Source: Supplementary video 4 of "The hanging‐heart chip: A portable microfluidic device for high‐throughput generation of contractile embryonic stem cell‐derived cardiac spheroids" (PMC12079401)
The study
The authors build a pump-free, pipette-loaded chip with 50 through-holes, each 2 mm wide and holding one hanging droplet of medium. Mouse embryonic stem cells (line D3) are loaded as a suspension, settle into the droplets, form embryoid bodies (EBs), and are kept in differentiation medium without LIF for up to 15 days to test the chip as a way of making cardiac spheroids.

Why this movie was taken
It follows EBs on the chip from day 3 to day 6 of culture. The view is greyscale, with no fluorescent marker mentioned; the large circles are the chip's openings and the dark bodies inside them are the EBs. Time-lapse was done on a Nikon Ti2. The printed clock runs from 00:00:00 to 99:00:00, read as hours, so about 3 h per frame if evenly spaced. Scale bar 500 µm. The cell loading density and any medium changes during filming are not stated.

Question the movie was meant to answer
What happens to the size, shape and position of EBs kept in the chip's droplets over several days?

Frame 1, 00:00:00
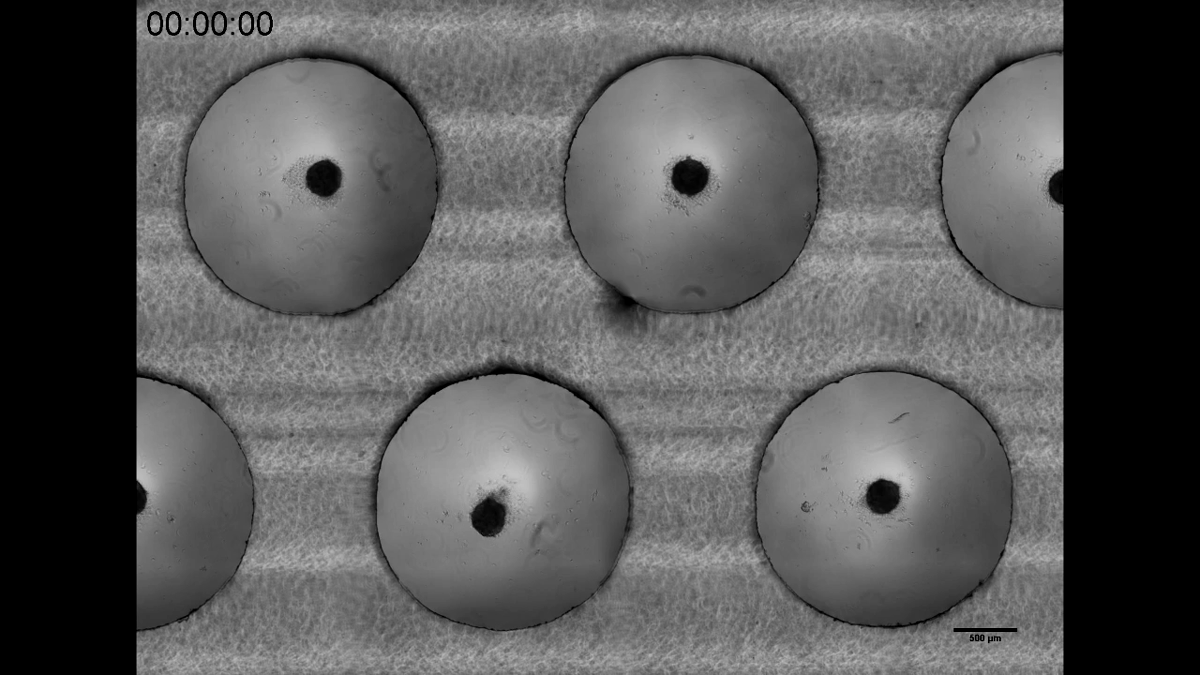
Each droplet of medium holds mouse embryonic stem cells that have gathered into a single embryoid body. With no solid surface to grip, the cells sink to the curved air-liquid interface near the droplet's lowest point, where they meet and stick. In mouse ES cells generally, E-cadherin drives this adhesion and cortical tension then rounds the aggregate. Without LIF, self-renewal signalling falls away, and EBs of this age typically form an outer primitive endoderm and begin specifying germ layers, including the mesoderm that yields cardiomyocytes; nothing here labels those fates. The movie probes whether the droplets supply enough nutrient and oxygen for growth, and whether each EB stays single, round and in place.

At day 3 aggregation is already complete: all four fully visible openings contain one compact EB, and two more are cut by the field edge. The EBs measure roughly 275-295 µm across, similar between droplets, suggesting even loading, and they are thick enough to block most, but not yet all, of the transmitted light. Two rest within about 50 µm of the middle of their openings, while the left one in the upper row lies about 120 µm off and the left one fully visible in the lower row about 165 µm off (called the off-centre EB below), so the resting point varies between droplets. Loose granular material around several is probably unincorporated or dead cells, with a small tuft touching the off-centre EB.

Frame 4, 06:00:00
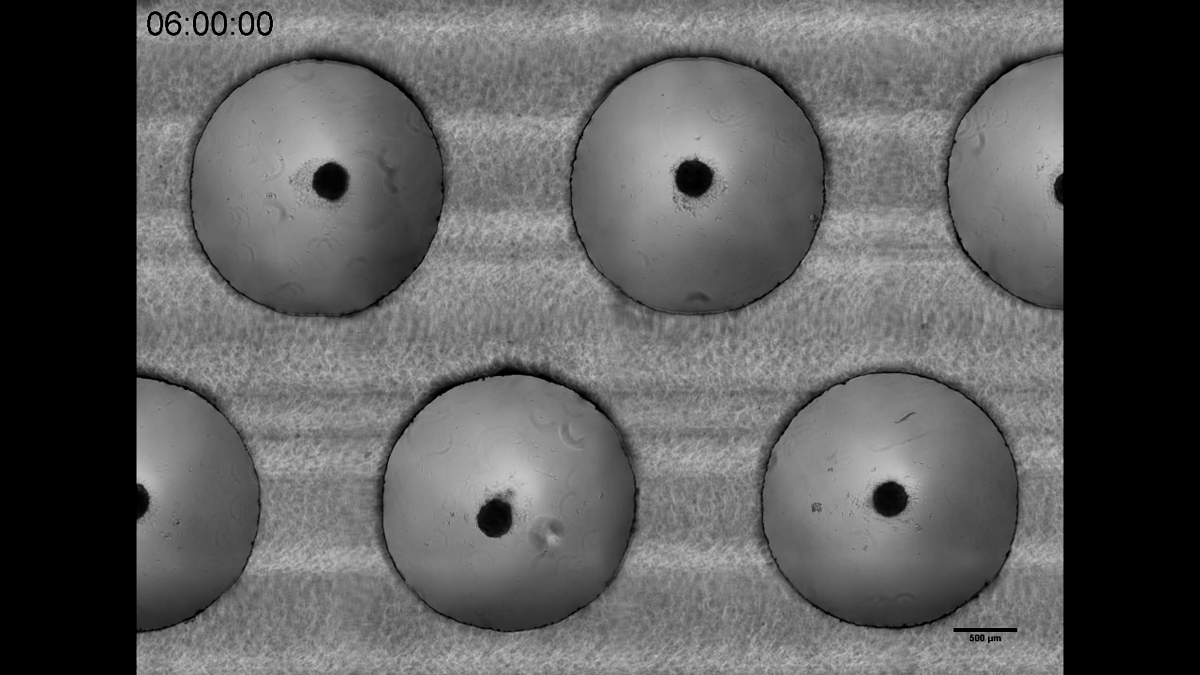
The EBs hold together as single cohesive bodies over these six hours, with no clear growth yet. Their outlines look slightly smoother, most noticeably on the off-centre EB, which was a little angular and is now closer to round. This probably reflects surface cells tightening their contacts and cortical tension evening out the edge, although a slight rotation or focus change could look similar. The middle upper EB still carries a small nub and a low bump that it had from the start.

Any gain in diameter is about 5 µm, below the measurement limit. Published mouse ES doubling times run from about 13 to 34 h depending on culture conditions [PMC4715829], and because diameter follows the cube root of volume, even full proliferation would add only about 4-11% here. So this interval cannot separate slow growth from none. The EB interiors let through slightly less light than at the start, a possible first sign of thicker or denser tissue.

Each EB stays within about 20 µm of its place in its opening, since most of the shared sideways shift is the whole chip moving. The off-centre EB has not slid to the middle, so its resting point is stable. Its tuft remains beside it, neither absorbed nor shed.

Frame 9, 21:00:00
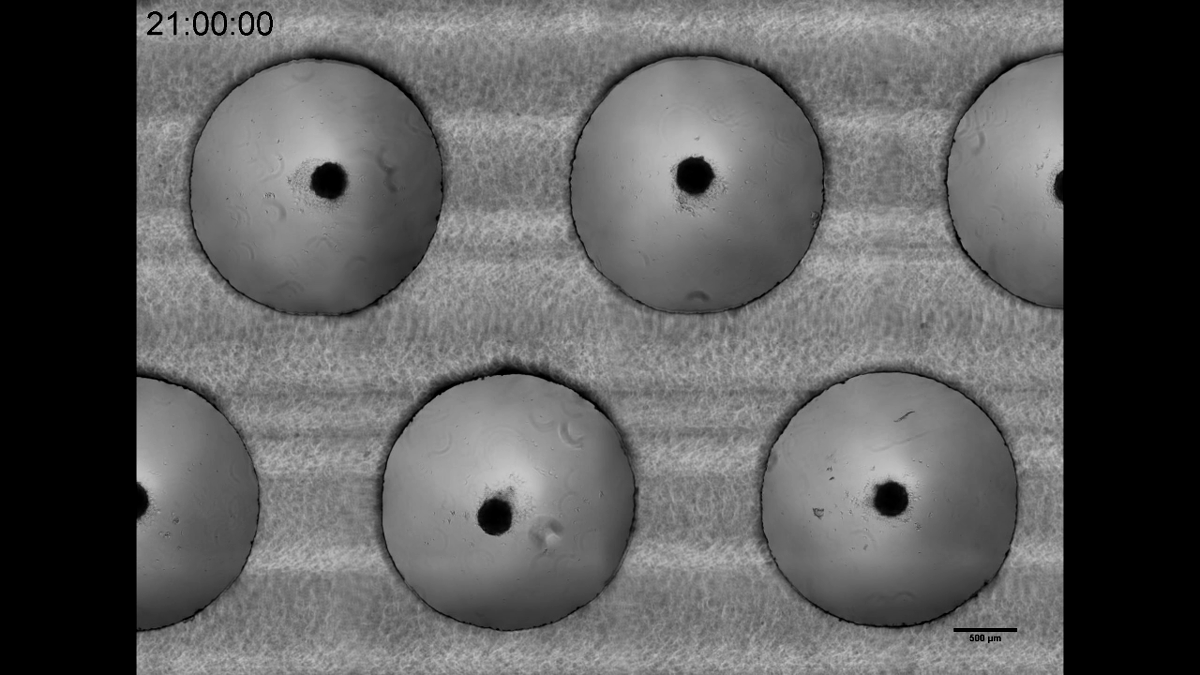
The EBs become markedly more opaque over these 15 hours while their outlines stay the same size, so tissue is probably accumulating in depth or packing more tightly. The light reaching through their centres falls by more than half in all four fully visible EBs, although the background and the dark rims of the openings do not darken. More cells in a taller body, compaction, or a dying, dense core could each do this. Diameter changes by less than about 6 µm, whereas full proliferation at published mouse ES rates would add roughly 11-31%. The stable outline therefore argues against fast, even expansion, but it does not show that cell gain and loss are balanced, because depth and density are changing unseen.

The EB in the middle of the upper row turns slowly in place. The nub and the low bump it has carried since the start shift together around its edge by about 10 degrees or more, while the loose material beside it does not turn with them. They are therefore lasting surface features, perhaps attached cells. The right lower EB gains a small nub by about 12 h on the side facing loose material, and keeps it.

Each EB keeps its place in its droplet to about 15 µm, including the off-centre one. The loose material persists, so it is not being efficiently incorporated.

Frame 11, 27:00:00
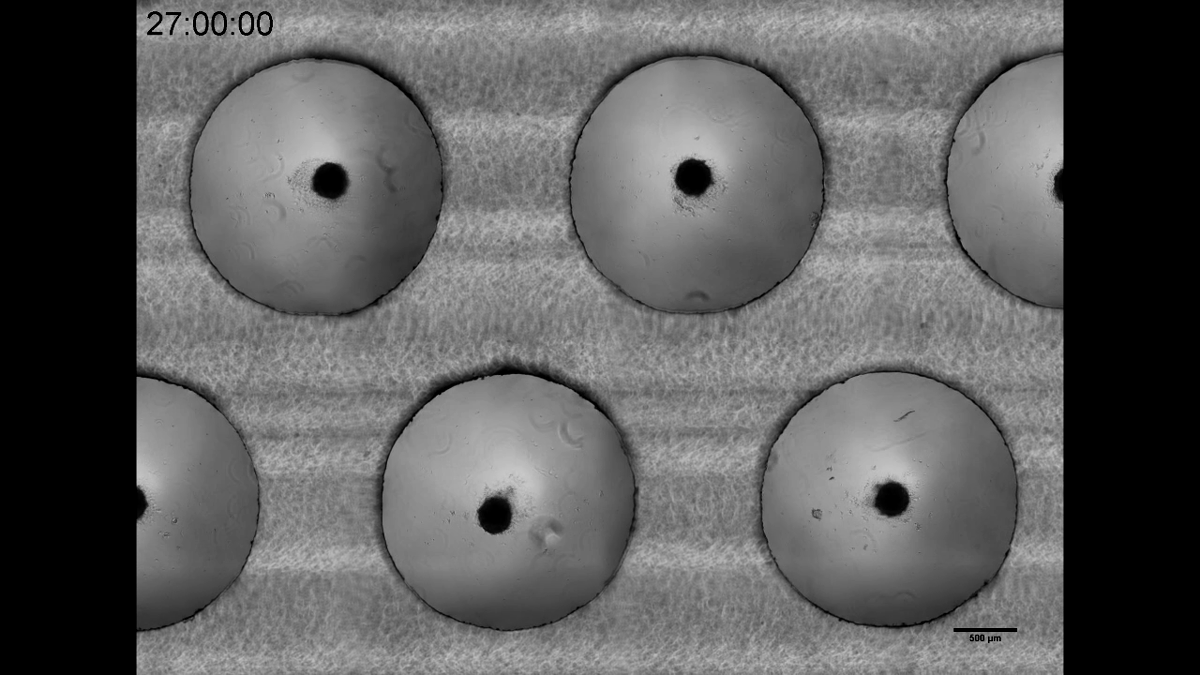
The EBs keep darkening over these six hours while each stays a single body of about 280-300 µm, so the interior is still changing although the outline is not. Light passing through their centres drops by a further quarter to a half. Since the start, unrestrained division at published mouse ES doubling times would have raised diameter by roughly 20-60%, yet the diameters are within about 2% of their first values. Fast outward growth is therefore ruled out, but thickening, compaction or a denser core could hide some cell gain inside the opaque bodies.

The EB in the middle of the upper row continues to turn. Its two small bumps are still present, only lower, and now lie about 30 degrees further round the edge than at the start. The same bumps moving together fit slow rotation in place better than surface cells being repeatedly shed and replaced. Such turning shows that an EB can roll on the liquid interface without leaving its resting spot.

Each EB holds its place to within about 20 µm, including the off-centre one, which still has its tuft. Surrounding loose material shifts only slightly and shows no steady movement into the EBs.

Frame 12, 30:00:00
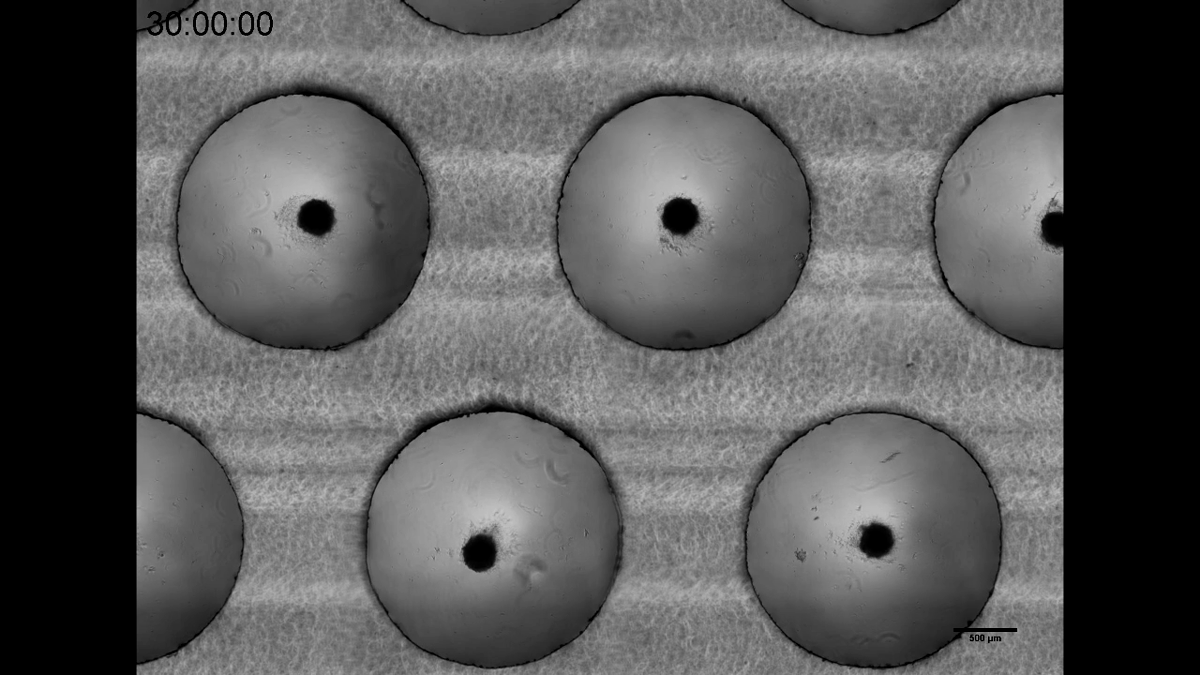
The EBs keep their size and stay single over these three hours, with diameters still about 275-295 µm. Three hours is too short for proliferation to show, so this adds no evidence about why the outline has stopped expanding.

The interval says more about how firmly each EB rests. The whole chip shifted by roughly 320 µm in the field, yet every fully visible EB kept its place within its own opening to about 15 µm, including the off-centre one. Gravity and the curved lower interface probably hold them there. The loose cells or debris keep nearly the same arrangement around each EB, so whatever moved the chip did not stir the droplets enough to scatter them; whether it involved handling or a medium change cannot be told. The EB cut by the lower-left field edge has only passed out of view.

Small edge irregularities persist, including the bumps on the middle upper EB and the nub on the right lower one, with no sustained shape change.

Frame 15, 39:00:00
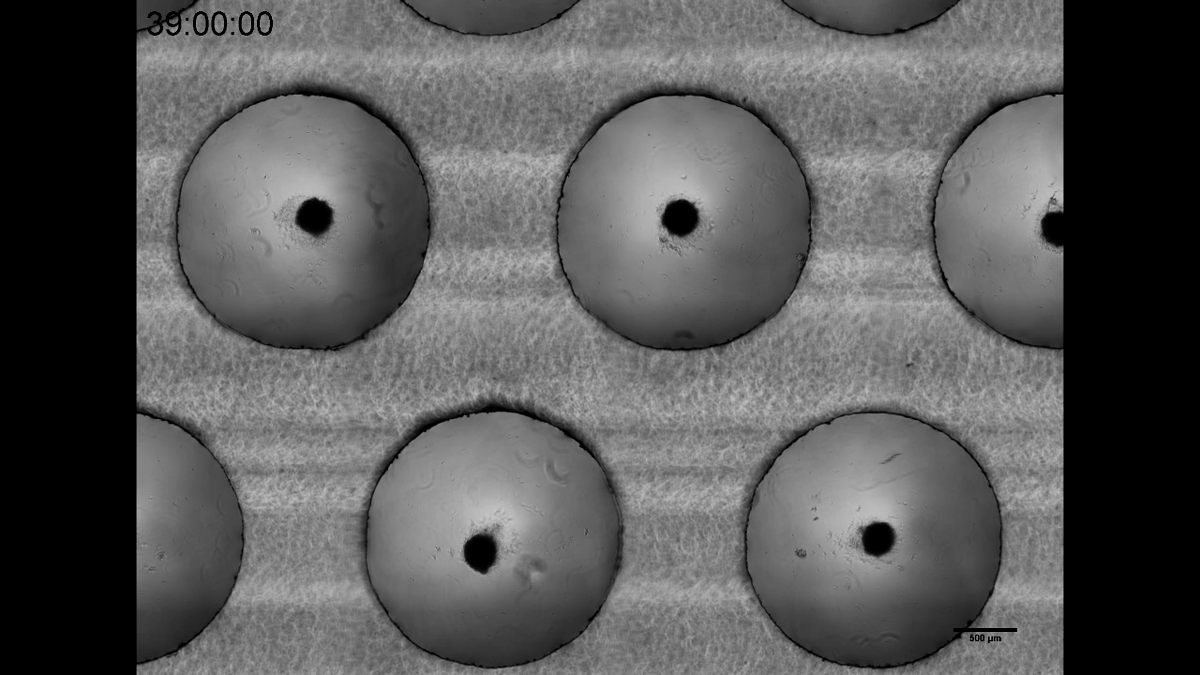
The EBs remain single, compact bodies, but they are not completely still. Three of them, the left and middle ones in the upper row and the right one in the lower row, drift by about 10-20 µm within their own openings while the chip stays put. Most of the loose material beside them does not follow, so it is probably not tightly bound to the EBs, and the EBs seem free to roll or slide a little on the liquid interface. Shifting weight, uneven cell rearrangement or weak fluid flow could each drive this.

The off-centre EB becomes slightly longer and more tapered on the side away from its tuft, with a small point visible by 36 h; its long axis rises from about 305 to 320 µm. Local cell rearrangement or growth could produce this, as could a rotation that brings another profile into view; one small bulge does not show tissue patterning.

Mean diameters stay near 270-295 µm, with no gain beyond measurement error, and the right lower EB is if anything slightly smaller. Nine hours is shorter than a mouse ES cell cycle, but the cumulative plateau of the outline still argues against fast outward growth.

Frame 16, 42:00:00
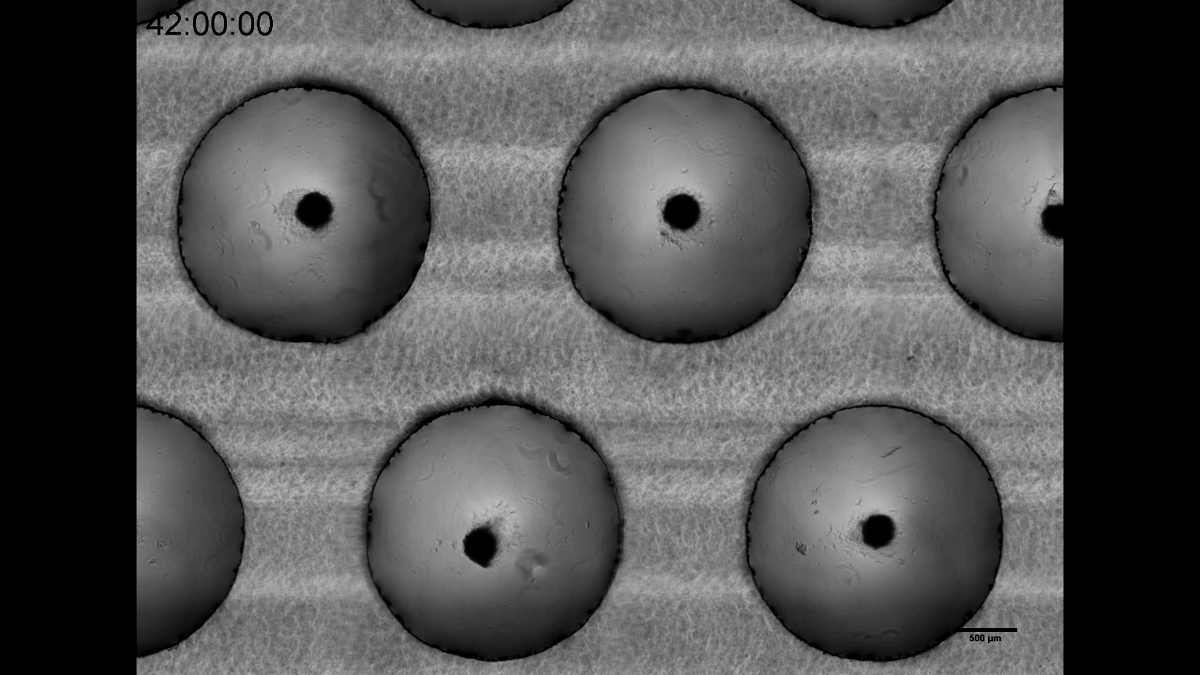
The EBs stay single and compact, about 270-295 µm across. Three hours is too short for division to show, so this adds little about the cause of the plateau.

Slow drift continues in part. The left upper EB moves about 10 µm further in the direction it was already taking, and the middle upper EB moves a similar small distance onward, while the right lower EB slips back by about 10 µm. These steps are near the measurement limit, and the whole chip moved by roughly 55 µm. Because each droplet behaves differently, a common flow is unlikely; each EB probably creeps or rolls on its own patch of curved interface as its weight or contacts shift.

The middle upper EB is now at its smoothest, its last bump no longer distinct. The off-centre EB stays angular, with a small point at its far edge and a corner next to its tuft. Its irregular outline has therefore outlasted one interval, and its long axis edges up to nearly 330 µm. Surface tension has not rounded it, perhaps because of local growth, uneven cell contacts or attached cells, although a slight turn could also alter its profile.

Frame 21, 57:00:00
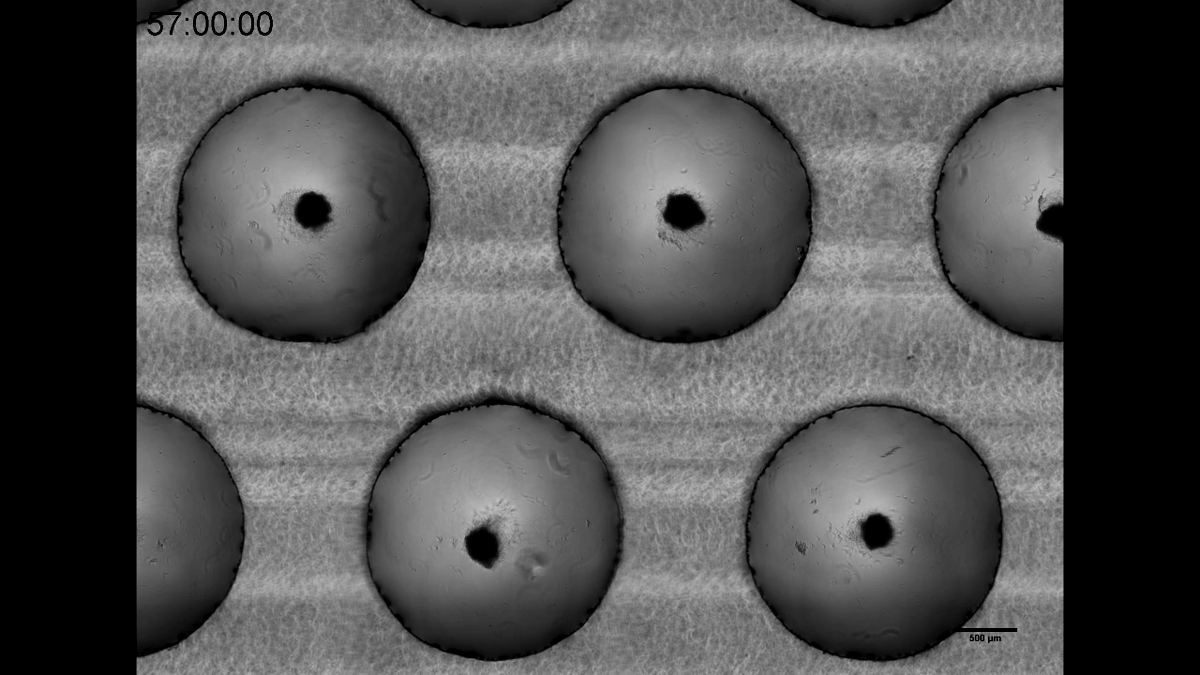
The EBs begin to lose their round shape, which suggests that growth or cell rearrangement is becoming uneven around the aggregate. The EB cut by the field edge is first: it is still rounded at 45 h and tapers toward its droplet's middle by 51 h. The middle upper EB stays nearly round until about 51 h, becomes angular by 54 h, and by 57 h bulges to one side, roughly 350 µm along its long axis but still about 290 µm across. Only the bulging edge moves, by about 35 µm, while the other edges stay put, so the body has not simply slid. The left upper EB has a small new corner at 57 h, and the off-centre EB stays angular.

Rotation could expose a different profile, but similar changes in separate droplets make a shared cause more likely, such as developmental timing or a change in medium. Mouse ES aggregates of similar age can break symmetry and begin to elongate without a localized cue [PMC11607688]; whether that happens here is unknown without lineage markers. No loose clump is seen joining the middle EB, so local outgrowth or remodelling is likelier than fusion. Its silhouette area rises by about 8%, almost all in the bulge, a hint that the plateau may be ending. All EBs stay close to their resting places.

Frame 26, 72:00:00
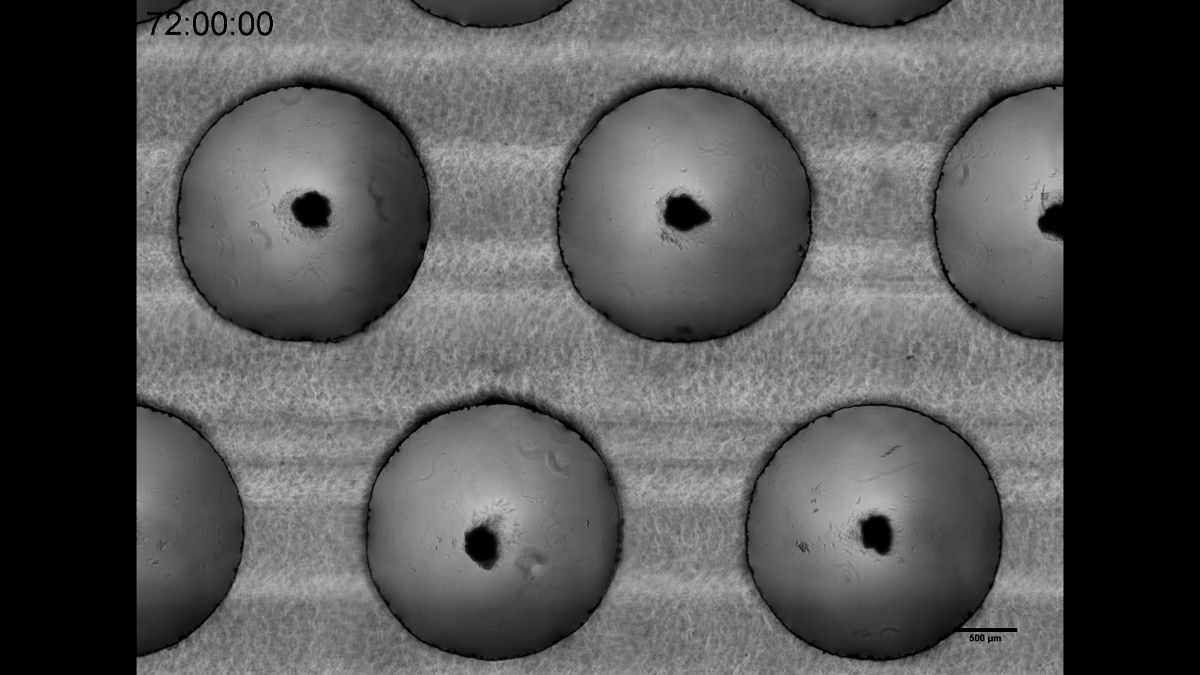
The EBs continue to lose their roundness, now in more droplets, which suggests that local outgrowth or remodelling is outpacing the surface tension that would round them up. The middle upper EB draws its bulge into a blunt point by about 63 h and keeps it through 72 h, now about 380 µm long. The right lower EB is only slightly oval at 60 h, about 300 by 260 µm, then becomes longer and squarer by 63-66 h, with a notch in its leading edge, and reaches about 330 µm. The left upper EB keeps the corner it gained at 57 h, becomes shallowly lobed, and by 72 h starts to push out about 20 µm on the side facing its granular material. The off-centre EB lengthens only a little.

Persistence over several hours, with the same side leading, makes the middle EB's bulge unlikely to be a passing bump; a turn remains possible for the right lower EB. The bulges point in different directions, so a common flow is an unlikely cause. Uneven proliferation, adhesion or early tissue segregation could each contribute. The right lower EB narrows slightly, to about 250 µm, as it lengthens, so part of its change is tissue redistributed rather than added, although its silhouette area also grows by roughly 10%. Depth is unseen. Every EB stays single and essentially in place.

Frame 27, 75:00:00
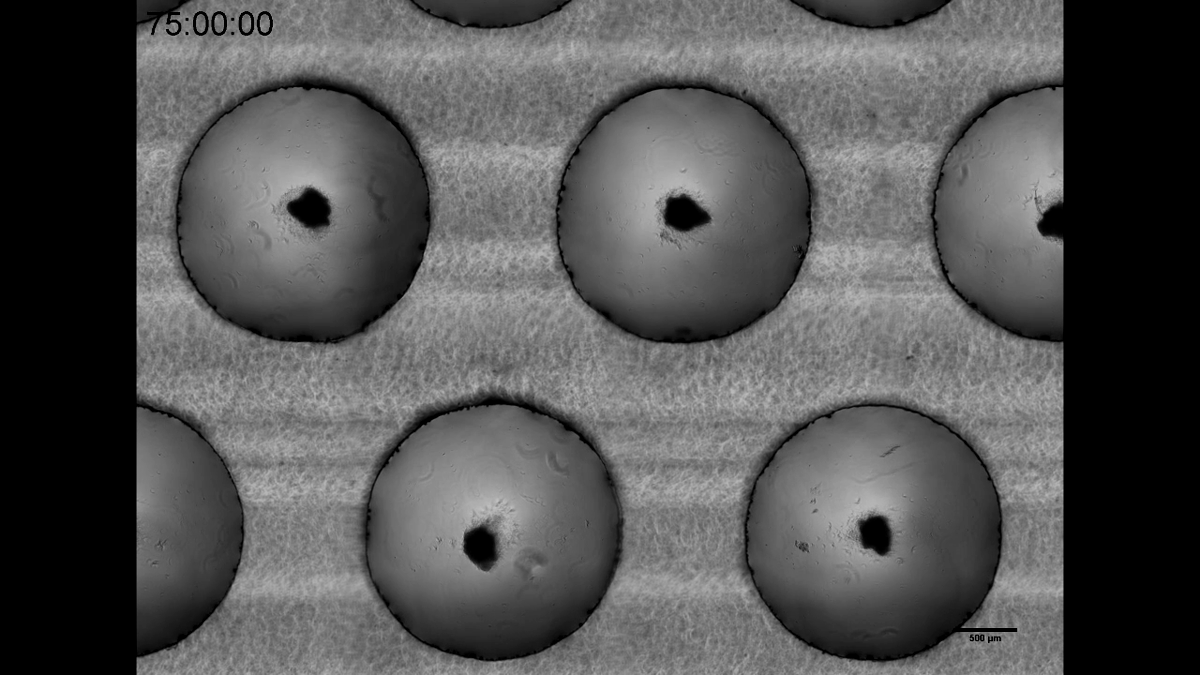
The left upper EB sharply extends a change that had just begun, from a shallow-lobed body about 335 µm long to a tapered one about 365 µm long. Its blunt point advances another 30 µm or so into the loose granular material beside it, a second, broader peak rises by about 25 µm on an adjacent side, and the small corner persists opposite the point. Because the other two sides stay in place to within a few micrometres, the EB has not simply slid across the droplet.

Its silhouette area grows by roughly 9% in three hours, too fast for division alone at usual mouse ES rates. Cell rearrangement that spreads the body sideways, a slight roll that exposes an already uneven side, or loose cells joining the surface are likelier, and the opaque silhouette cannot separate them. No distinct clump is seen merging.

The middle upper EB keeps its blunt point, and the two lower EBs stay angular with only small changes. Three of the four fully visible EBs thus hold their form while one remodels or turns, so the EBs are not changing shape in step. All remain single and near their resting places.

